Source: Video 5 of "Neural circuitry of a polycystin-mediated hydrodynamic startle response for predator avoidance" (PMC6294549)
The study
The authors examine how planktonic nectochaete larvae (about 3 days old) startle when the surrounding water is disturbed, using behaviour assays, calcium imaging, genetics and electron-microscopy circuit reconstruction.

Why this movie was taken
To test candidate mechanosensory neurons in the head. A larva injected with Palmi-tdTomato-P2A-GCaMP6s mRNA, expressed ubiquitously, is glued down, seen in ventral view, and stimulated with a vibrating filament from the anterior (50 µm from the head in these experiments). Mecamylamine was added to reduce muscle contractions. Left panel: DIC. Right panel: Palmi-tdTomato (magenta, membrane reference) and GCaMP6s (green, brighter when calcium rises). Arrows in the first frame label hCR1r and hCR1l (right and left collar receptor neurons) and, between them, MS1, another type of collared neuron with one cilium. The printed clock runs from -1.20 to 5.04 s, with 0 at stimulus start; most recordings were at 4 Hz. Scale bar 20 µm.

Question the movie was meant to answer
Does calcium change in hCR1r, hCR1l or MS1 around the vibration, and if so in which cells and when?

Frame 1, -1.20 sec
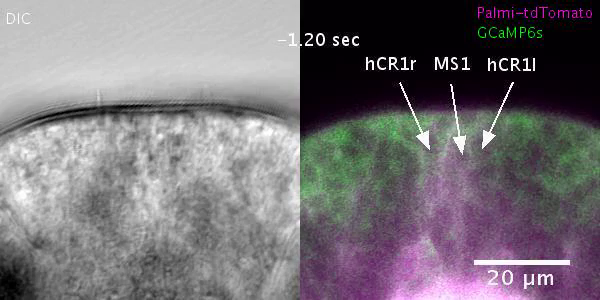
The front of the larva's head carries the sensory neurons that may warn it of disturbed water. hCR1r and hCR1l form a left-right pair of collar receptors, whose sensory endings have cilia ringed by microvilli. MS1, between them, is also collared but has a single cilium. In such cells, water movement is thought to bend the cilium and open cation channels. The resulting depolarization would let in calcium and drive transmitter release onto circuits that move the cilia and muscles in a startle. Here the filament supplies the water movement, and GCaMP6s will report which of the three cells respond and when. Mecamylamine, a nicotinic blocker, should weaken contraction downstream, so the head stays in place while the sensors can still respond.

At 1.2 s before stimulation, the three cells appear to be at rest: none stands out in GCaMP6s from its neighbours. The stronger lateral signal is probably baseline, since the sensor is expressed everywhere, and one frame cannot show activity. Membrane-targeted tdTomato is strongest deeper along the midline, probably where packed neurites form neuropil. Two fine projections cross the head surface in DIC, roughly symmetrical about the midline; they are plausibly sensory cilia, but cannot be assigned to particular neurons from this frame.

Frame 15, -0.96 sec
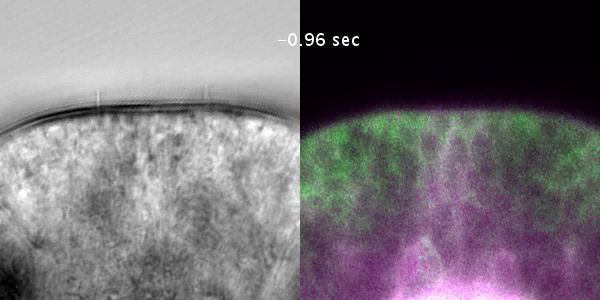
HCR1r, hCR1l and MS1 are still at rest. None shows a calcium rise over this quarter second, as expected with the stimulus still about a second away. With the arrows gone, the sites they marked can be seen as dim, rounded profiles just beneath the head surface, outlined by slightly brighter rims. These are probably the cell bodies. Their dim centres may be nuclei, from which GCaMP6s is often largely excluded, so the darkness need not mean unusually low calcium. This low baseline should make a later rise easy to detect.

The lateral tissue keeps its patchy GCaMP6s signal with no cell flashing, which supports the earlier reading of baseline expression. The two projections on the head surface remain straight and in place, the second now clearer. That fits stiff sensory cilia better than beating ones, although sampling this slow could miss a beat. The clearer detail probably reflects a small focus shift, not a cellular response.

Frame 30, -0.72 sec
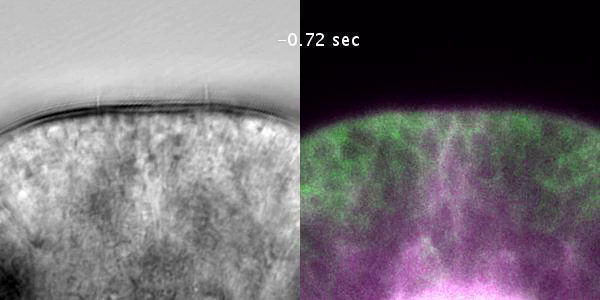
The three marked neurons remain at rest: with about 0.7 s to go before the filament moves, GCaMP6s rises in none of hCR1r, hCR1l or MS1. Their dim profiles are still beneath the head surface but blend more into their surroundings. The GCaMP6s patches beside them soften in the same way, so this probably reflects image noise or slight refocusing, not calcium. The lack of spontaneous flashes over these first samples suggests low resting activity, though brief or weak events could be missed at 4 Hz.

In DIC, the two surface projections keep their bases, but one is now fainter and the other clearer. A single focus shift could do this if they lie at different depths; otherwise each may have tilted slightly out of the plane. If they are sensory cilia, any such tilt came without a detectable calcium rise in the marked cells. The head outline holds steady, with no sign of contraction.

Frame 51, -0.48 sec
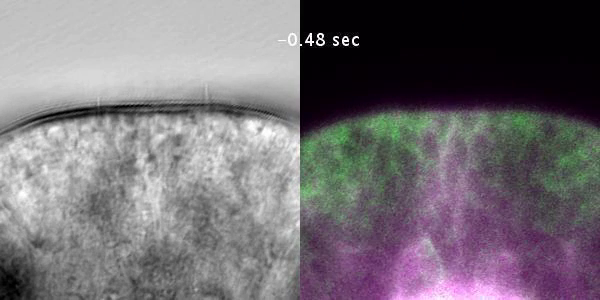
HCR1r, hCR1l and MS1 stay at resting calcium: GCaMP6s does not rise at any of the three marked sites with about half a second left before the filament moves. Beneath the head surface, the signal in one lateral region looks a little more even, and the dim rounded profiles there are harder to pick out. No single cell brightens as a unit, so a small focus change or noise is more likely than a calcium event.

An earlier note worried that 4 Hz sampling could miss brief events. GCaMP6s typically takes several hundred milliseconds or longer to dim, so sizeable ones should outlast a frame; weak ones could still escape.

In DIC, both surface projections stay upright on the same bases and the head outline keeps its shape, giving no sign of ciliary deflection or muscle contraction. The sensors and the head are both quiet before the stimulus.

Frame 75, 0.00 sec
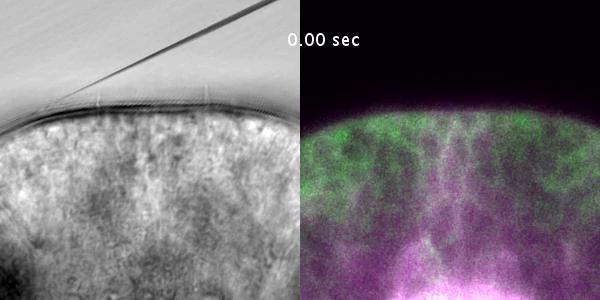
The head has just met the stimulus, but the marked neurons have not visibly answered. At 0 s the filament appears in DIC, angled across the water in front of the head with its tip near one lateral projection, probably on the animal's right in this ventral view. GCaMP6s stays near baseline at all three marked sites. That does not rule out activation: in other mechanosensory cells, channels open within milliseconds or less, whereas GCaMP6s needs roughly a hundred milliseconds or more to brighten. If hCR1r, hCR1l or MS1 has been excited, the signal should appear in the next frames.

The projection nearest the tip looks slightly tilted, while the other stays upright. Water movement could be bending the nearer one, but the shift is too small to be sure. The head surface is not dented or contracted, so nothing shows contact, although the depth of the tip cannot be judged here.

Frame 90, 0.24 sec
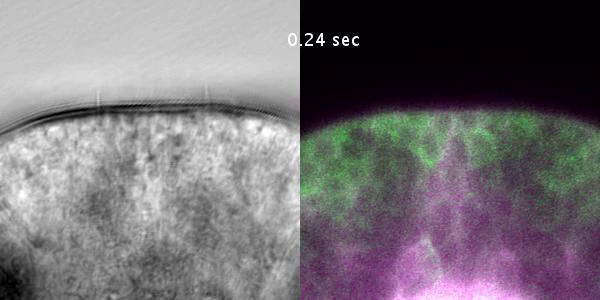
The collar receptors are answering the vibration: within 0.24 s of its onset, calcium has risen in a pair of cells flanking the midline just beneath the head surface. Their positions match hCR1r and hCR1l, and both have already reached about half of a strong response, with GCaMP6s up roughly 30% over rest in each. The cell on the animal's right, hCR1r, looks brighter, especially along its deeper edge, but it also started from a higher baseline; the rise itself is equal in the two. The pair therefore seems to be excited together, even though the filament tip was nearer hCR1r.

MS1, between them, shows no clear rise, so being collared and ciliated does not by itself make a cell respond here. A much weaker rise may be starting in a symmetrical pair of cells about 20 µm to either side of the midline and slightly deeper; it is only a little above the noise so far.

The speed fits direct mechanical activation, though one sample cannot exclude input from other neurons. The head keeps its outline, so contraction is unlikely to have produced the signal. The filament is gone from view, and both surface projections stand upright. They lie lateral to the responding cells, which weakens any assumption that they are these neurons' cilia.

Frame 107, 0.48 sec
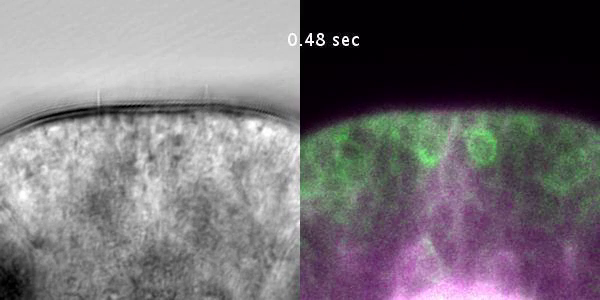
Calcium is still climbing in both collar receptors about half a second after vibration onset, and they are climbing together. The cell on the animal's left, hCR1l, now shows a nearly complete GCaMP6s shell around a dimmer centre, probably thin cytoplasm around the nucleus. hCR1r brightens most as a crescent along its deeper side, where the optical section may catch more of its cytoplasm. Both have nearly doubled their rise of a quarter second ago, so neither cell leads at this sampling rate.

The continuing rise could reflect sustained channel opening, further calcium entry through voltage-gated channels, or simply GCaMP6s binding calcium slowly.

MS1 still shows no distinct rise. A faint increase persists in the pair of lateral cells about 20 µm from the midline, while their membrane tdTomato stays the same, so focus is an unlikely cause. The collar receptors are probably not the only cells in the head to sense the disturbance or receive its signal. The head outline remains steady, so the response continues without visible contraction.

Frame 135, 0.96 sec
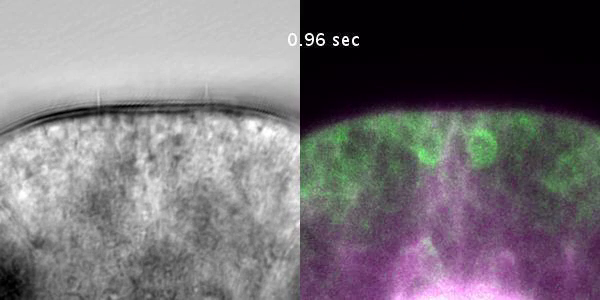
Calcium in the two collar receptors has stopped climbing and is holding at a plateau: almost a second after vibration onset, hCR1r and hCR1l are both within a few per cent of their strongest signal. hCR1r keeps its bright crescent along the deeper side. hCR1l looks more like a disc than a shell, but its centre and rim have brightened by the same amount throughout, so this does not show calcium arriving late in the nucleus. Glow from cytoplasm above and below the nucleus could account for the centre.

The plateau need not mean that the channels are still open, because GCaMP6s dims slowly and calcium takes time to be pumped out.

MS1 still shows no distinct rise. The pale strand between the receptors appears in both tdTomato and GCaMP6s, so it is probably membrane-rich tissue rather than active MS1.

A weaker response is now clear in a symmetrical pair of cells about 20 µm lateral to the midline and roughly 8 µm deeper than the receptors. Their GCaMP6s is up by about a tenth, well beyond the fluctuation of other tissue, with no change in tdTomato. Their position fits antennal sensory cells, a probable identification. They could be sensing the vibration themselves or be driven by other neurons. The head outline remains steady.

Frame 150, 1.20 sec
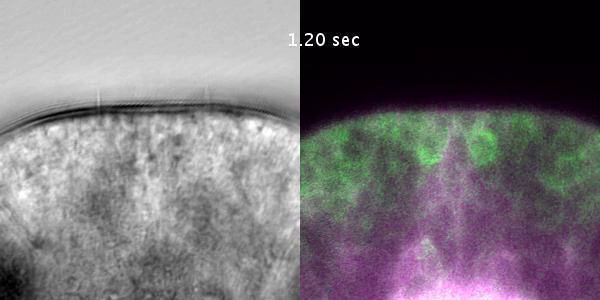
The two collar receptors have begun to come down from their peak. hCR1r and hCR1l are still strongly raised 1.2 s after vibration onset, at about nine tenths of their maximum, but the crescent along hCR1r's deeper side is less intense and hCR1l's rim has softened a little. Calcium pumps and exchangers may now be outpacing entry. GCaMP6s releases calcium slowly, so the calcium itself could be falling faster than the signal suggests.

The drop is small, but it is similar in the two cells, and the centre and rim of hCR1l fall together, as expected for a loss of calcium signal from the whole cell.

MS1 shows no distinct rise between them. On both sides of the head, the weakly responding lateral cells stay slightly above rest; curved outlines on the animal's left make that one easier to see. Their small rise has lasted about as long as the receptors' plateau, which favours a response to the same event over random fluctuation. The head outline stays steady, without visible contraction.

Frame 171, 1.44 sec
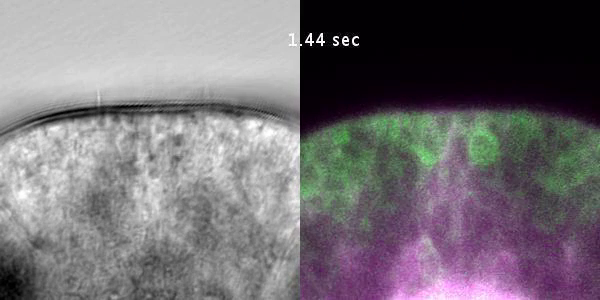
Calcium is falling slowly but steadily in both collar receptors. At 1.44 s after vibration onset hCR1r and hCR1l still hold about four fifths or more of their peak rise. hCR1r has lost a little more of its bright crescent, now a short, thicker band on its deeper side. hCR1l remains a strongly lit disc, dimming evenly across centre and rim. This is the second successive fall in both cells, so the decline suggested in the last note is real, although slight movement of the midline tdTomato pattern shows that focus adds some uncertainty.

The slow fall suggests that calcium is being cleared gradually, or that a little entry continues. Slow GCaMP6s decay also prolongs it, so the signal does not require open channels.

The weak response in the lateral pair of cells is also past its best and fading on both sides. Shared timing with the receptors fits one brief disturbance felt, directly or through connections, by several cells.

MS1 still shows no distinct rise, and the head outline holds steady.

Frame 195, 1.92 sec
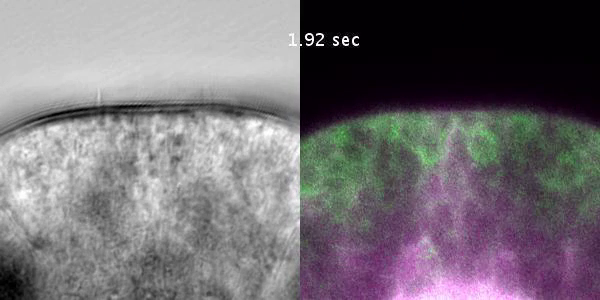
Calcium continues to fall in both collar receptors. About 1.9 s after vibration onset, hCR1r and hCR1l retain roughly 60 and 65% of their peak rise. hCR1l has faded from a strongly lit disc to a softer, dimmer one, and hCR1r's deep-side band is less intense, yet both stand out clearly above their pre-stimulus level. The drop has built up gradually since about 1 s rather than happening abruptly, and it is far larger than any change in surrounding tissue, so focus or bleaching cannot explain it.

Calcium entry has probably slowed or stopped, letting pumps and exchangers clear the cytoplasm while GCaMP6s slowly releases its calcium. The filament has not been seen since 0 s, so the vibration may have ended long ago, but a moving filament could be missed between scans. The movie therefore cannot say whether the stimulus stopped or the channels adapted.

MS1 shows no distinct rise, even this late, which argues against a delayed response so far. The head outline remains steady, so contraction does not explain the fading.

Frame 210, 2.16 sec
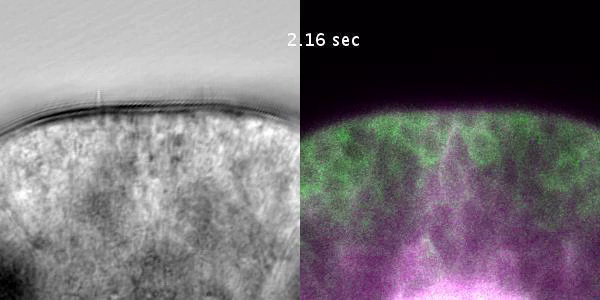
Calcium in the two collar receptors has now fallen to about half of its peak rise, a little below half in hCR1r and just above it in hCR1l. hCR1r's deep-side band is softer and hCR1l has faded to a paler disc, but both cells still stand out from the surrounding tissue and remain well above rest. Lateral tissue keeps roughly its earlier GCaMP6s brightness, so bleaching or a general loss of signal does not explain a drop centred on the pair. The tdTomato outlines along the midline have shifted only slightly.

The two cells recover nearly together, as they would if each were clearing calcium after a shared stimulus had ended or its channels had adapted. A half-recovery time of more than two seconds after onset is slow compared with the decay constant of about 0.7 s that GCaMP6s gives after a brief event in mouse sensory neurons [PMC5898788]. Cool sea water would slow the sensor, but calcium itself may also be clearing slowly here.

MS1 shows no distinct rise between them, and the head outline stays steady, without visible contraction.

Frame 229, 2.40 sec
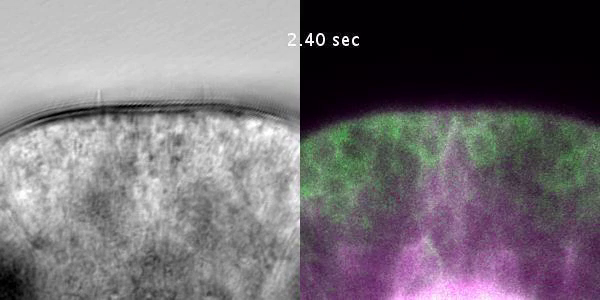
Both collar receptors are still only about halfway through their recovery. At 2.40 s hCR1r keeps roughly two fifths of its peak calcium signal and hCR1l about half, seen as a slightly weaker deep-side band and a softer ring. This step is smaller than the ones before it, but both cells remain well above rest, so it does not show that recovery is complete or has levelled off. Noise and a slight focus shift are as likely to explain one small step. Pumps and exchangers are probably still removing calcium from the cytoplasm, with GCaMP6s following behind.

The weak lateral cells have only a small excess left, if any, which would fit a shorter or simply smaller response than that of the collar receptors. A persistent bright spot lateral to hCR1r has kept about the same brightness since before the stimulus, so it reports baseline sensor rather than a response.

MS1 still shows no distinct rise. Both surface projections keep their bases and the head outline is steady, so the recovery proceeds without visible movement of the head.

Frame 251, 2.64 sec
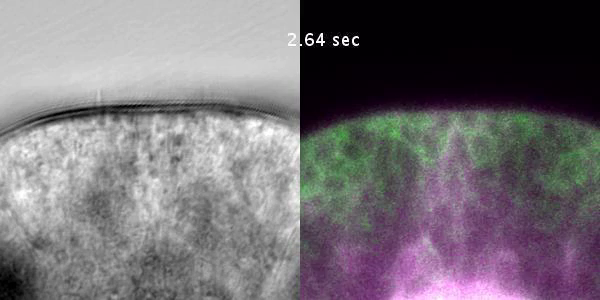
HCR1r and hCR1l continue to clear calcium, and about a third of the peak rise remains in each 2.6 s after vibration onset. The band along hCR1r's deeper side has thinned to a few patches, and hCR1l again shows a dimmer centre inside a faint rim. That makes them resemble the resting profiles, but the cells are still measurably brighter than before the stimulus. As calcium nears its resting level, pumps and exchangers have less to remove, so the last part of the recovery should be gradual.

A rise within a quarter second followed by a decline lasting over a second and a half is asymmetric, as expected when entry is fast and clearance slow. It also means that a second disturbance arriving now would act on cells that still carry some extra calcium; whether that would change their response cannot be told from one stimulus.

The weak lateral pair is close to baseline. MS1 still shows no distinct rise, and the head outline stays steady.

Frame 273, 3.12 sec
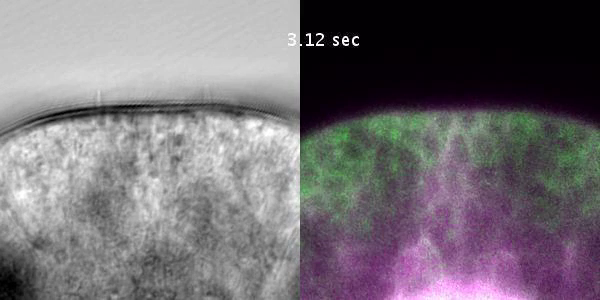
HCR1r and hCR1l are most of the way back to rest, but not quite there, about 3.1 s after vibration onset. A fifth to a quarter of the peak calcium rise remains. The last GCaMP6s patches on hCR1r's deeper side have faded into a thin, pale rim around a dim centre, and hCR1l is a faint disc. Baseline sensor contributes to these outlines, yet both cells are still brighter than before the stimulus, hCR1l a little more so.

Lateral tissue has lost only a few per cent of its GCaMP6s signal since the start, so bleaching explains very little of this loss. Pumps and exchangers are probably removing the last of the calcium that entered.

Neither receptor shows a second rise, so nothing suggests renewed stimulation or rebound firing strong enough to detect. MS1 remains without a distinct rise, and the head outline is unchanged.

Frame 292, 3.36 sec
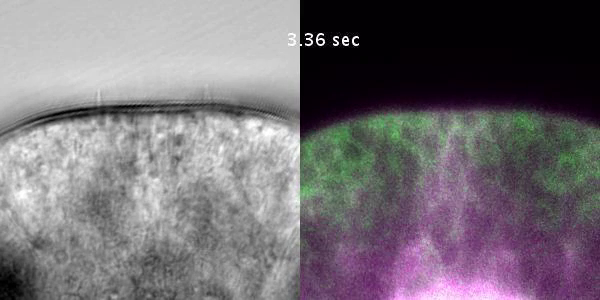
HCR1r and hCR1l are still losing the last of their calcium signal, with no second rise 3.4 s after vibration onset. About 15% of the peak rise remains in hCR1r and about 20% in hCR1l, too little to pick out easily by eye. hCR1r is a dim centre inside a thin, pale rim, and hCR1l a faint disc that barely stands out from its neighbours. The tail fits pumps and exchangers slowing as calcium approaches its resting level.

A thin streak of slightly stronger GCaMP6s appears along the pale strand beside hCR1r, toward the midline. It does not fill a cell body, and dark-centred profiles in the lateral tissue sharpen at the same time, so a slight focus shift or noise is more likely than a late response in MS1 or hCR1r.

The two surface projections and the head outline keep their positions, so nothing suggests renewed stimulation or contraction.

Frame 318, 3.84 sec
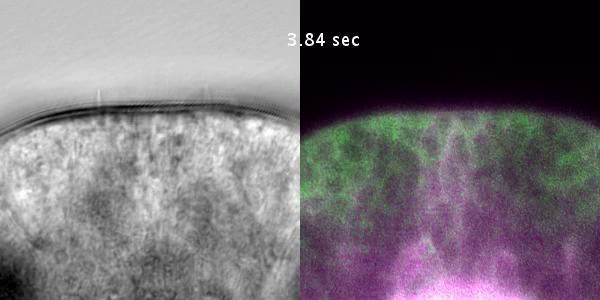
HCR1r and hCR1l are close to rest 3.8 s after vibration onset, each with only about a tenth of the peak calcium rise left and no convincing second rise. hCR1r's dim centre and thin rim stand out more clearly, with slightly more GCaMP6s along the deeper edge. The pale midline strand, rich in membrane tdTomato, sharpens alongside it, so a small focus shift explains this better than renewed calcium entry. The rim is also far weaker than the crescent at the response's peak.

The GCaMP6s streak noted beside hCR1r at 3.36 s has not grown or spread into a cell body, which strengthens the view that it was focus or noise. MS1 still shows no distinct rise, so a response delayed by several seconds looks increasingly unlikely.

The head outline and both surface projections stay in place. The receptors are probably finishing their recovery, with pumps removing the small excess that remains, without any visible movement of the head.

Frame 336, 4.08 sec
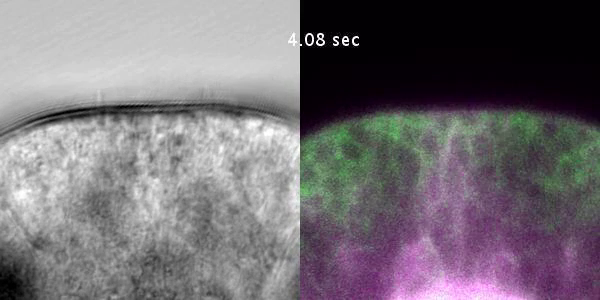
HCR1r and hCR1l are within about a tenth of their peak rise from resting calcium 4.1 s after vibration onset, and neither shows a second rise. hCR1r is still a dim centre, now with a softer rim and less GCaMP6s along its deeper edge. This reverses the slight brightening at 3.84 s and so supports reading that as focus rather than calcium entry. hCR1l is no brighter than its neighbours by eye.

In the lateral tissue on the animal's right, a dark-centred cell has become clearer, with brighter spots around it. It does not brighten as a whole, and the midline tdTomato outlines change too, so a slight focus shift is more likely than a late response.

MS1 shows no distinct rise. Both surface projections have faded in DIC but keep their bases, and the head outline is steady. The pair's activity therefore still looks like one transient tied to the vibration, with no sign of repeated firing strong enough to detect.

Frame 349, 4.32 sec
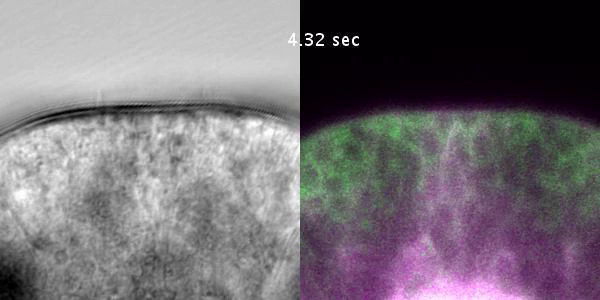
HCR1r and hCR1l have returned to about resting calcium 4.3 s after vibration onset, and nothing in the head visibly responds over this quarter second. hCR1r is a dim centre with a faint rim and no GCaMP6s crescent along its deeper side, and hCR1l does not stand out from its neighbours. Any remaining excess is within a tenth of the peak and close to the noise. MS1 shows no distinct rise.

The dark-centred lateral cell that had become clearer on the animal's right has blurred again, along with the spots around it. Such a quick reversal, without the cell ever brightening as a whole, strengthens the view that focus rather than calcium made it stand out. The head outline and the bases of the surface projections stay in place.

The receptors have thus needed around four seconds to clear the calcium from one stimulus. With no renewed stimulus visible, their mechanosensitive channels are probably mostly closed, and pumps need only offset small leaks.

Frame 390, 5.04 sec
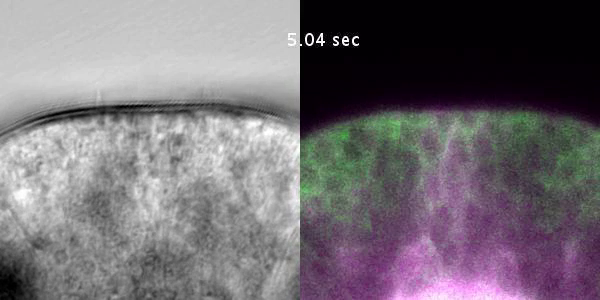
HCR1r and hCR1l end the recording at rest, with no second calcium rise up to 5.0 s after vibration onset. hCR1r is still a dim centre within a pale rim, and hCR1l does not stand out from its neighbours. Small GCaMP6s spots in the lateral tissue on the animal's right flicker without any cell brightening as a whole, so they are probably baseline sensor and noise.

Over the whole movie, both collar receptors gave one transient: it began in the two cells together within 0.24 s, peaked at about 0.7 s, fell to half by 2.1-2.4 s and reached baseline after about 4 s. A lateral pair of cells, probably antennal, gave a much weaker rise that faded by about 2.6 s. MS1 never showed a distinct rise, although weak signals could be hidden. The strength of their response makes the hCR1 pair good candidate vibration sensors, but they are not the only cells that responded, and calcium alone cannot show that they transduce the stimulus directly or trigger the startle.

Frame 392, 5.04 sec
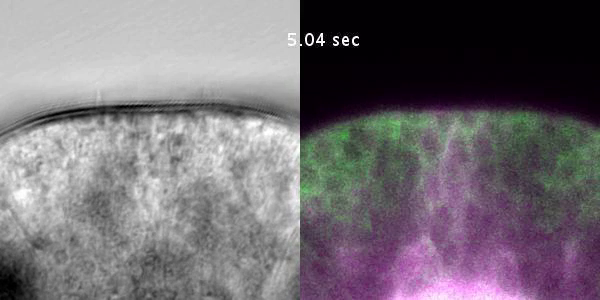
HCR1r, hCR1l and MS1 show nothing new here: the clock still reads 5.04 s and the picture is the same recorded moment held on screen. hCR1r keeps its dim centre and pale rim, and hCR1l still blends into its neighbours, but this repeat adds no time to the observed quiet period and is not further evidence that the cells stay at rest.

The conclusion therefore stands as it was: both collar receptors gave one calcium transient after the vibration and recovered, while MS1 gave no distinct rise. Whether the hCR1 pair would respond again, or MS1 would respond to a different stimulus, cannot be judged from this single trial in one larva.

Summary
The hCR1 collar receptors probably act as flow detectors at the front of the head. Water movement is thought to bend their cilia and open cation channels, and the resulting depolarization would let in calcium and drive transmitter release onto startle circuits. In the connectome, head collar receptors reach more postsynaptic cell types than any other head sensory neuron, which fits such a role [PMC12387772]. From -1.20 s to 0 s, hCR1r, hCR1l and MS1 sat at resting calcium. The filament was visible only at 0 s, and by 0.24 s GCaMP6s had risen equally in both hCR1 cells, to about half of peak. They peaked together at about 0.72 s, held near that level to about 1 s, then declined smoothly: half the rise remained at 2.1-2.4 s, about a fifth at 3.1-3.4 s, and baseline was reached after about 4 s, probably as pumps and exchangers cleared calcium and the slow sensor released its own. Neither rose again by 5.04 s. A symmetrical pair of cells about 20 µm lateral to the midline, probably antennal, also rose weakly, by about a tenth, from 0.24-0.48 s, and faded by about 2.6 s. MS1 showed no distinct rise. The head outline stayed steady, as expected if mecamylamine weakened contraction, so movement is unlikely to explain the signal.

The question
Yes: calcium rises in hCR1r and hCR1l after the vibration begins, but not detectably in MS1. At 0 s neither receptor stands out; at 0.24 s both do, and by 0.48 s both are above 90% of peak. They keep about 60-65% of it at 1.92 s, 15-20% at 3.36 s, and are at baseline by 5.04 s. The movie answers clearly for the hCR1 pair. For MS1 it answers only partly, because a weak signal could hide beside bright neighbours or outside the focal plane. Onset is known only to within one frame. One trial in one larva cannot show direct mechanical activation, nor that these cells trigger the startle.

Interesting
1. A pair of lateral cells responded too, at about a fifth of the receptors' strength. In a companion recording from the same study, a cell in this position is labelled an antenna cell and also brightens. Confidence is high that they responded, moderate on identity. They may sense the vibration themselves or receive input. Test: image them while ablating hCR1 cells or blocking transmission.

2. Both receptors rose and recovered nearly together although the filament tip was nearer hCR1r, and they took over two seconds to fall by half. GCaMP6s after a brief event in mouse sensory neurons decays with a constant near 0.7 s [PMC5898788], so slow clearance or sustained entry may contribute, though cooler temperature also slows the sensor. The duration is fairly certain, its cause unknown. Test: vary vibration length and filament side, and use a faster indicator.

3. Two stiff-looking projections stand on the head surface about 22 µm apart. They are probably not the hCR1 cilia: a z-stack of what appears to be the same larva shows hCR1 cilia only about 11 µm apart, in another plane. At 0 s the one nearer the filament may have tilted slightly. They are probably sensory cilia of other neurons; which ones is unknown. Test: trace them to their cell bodies and image those cells during vibration.

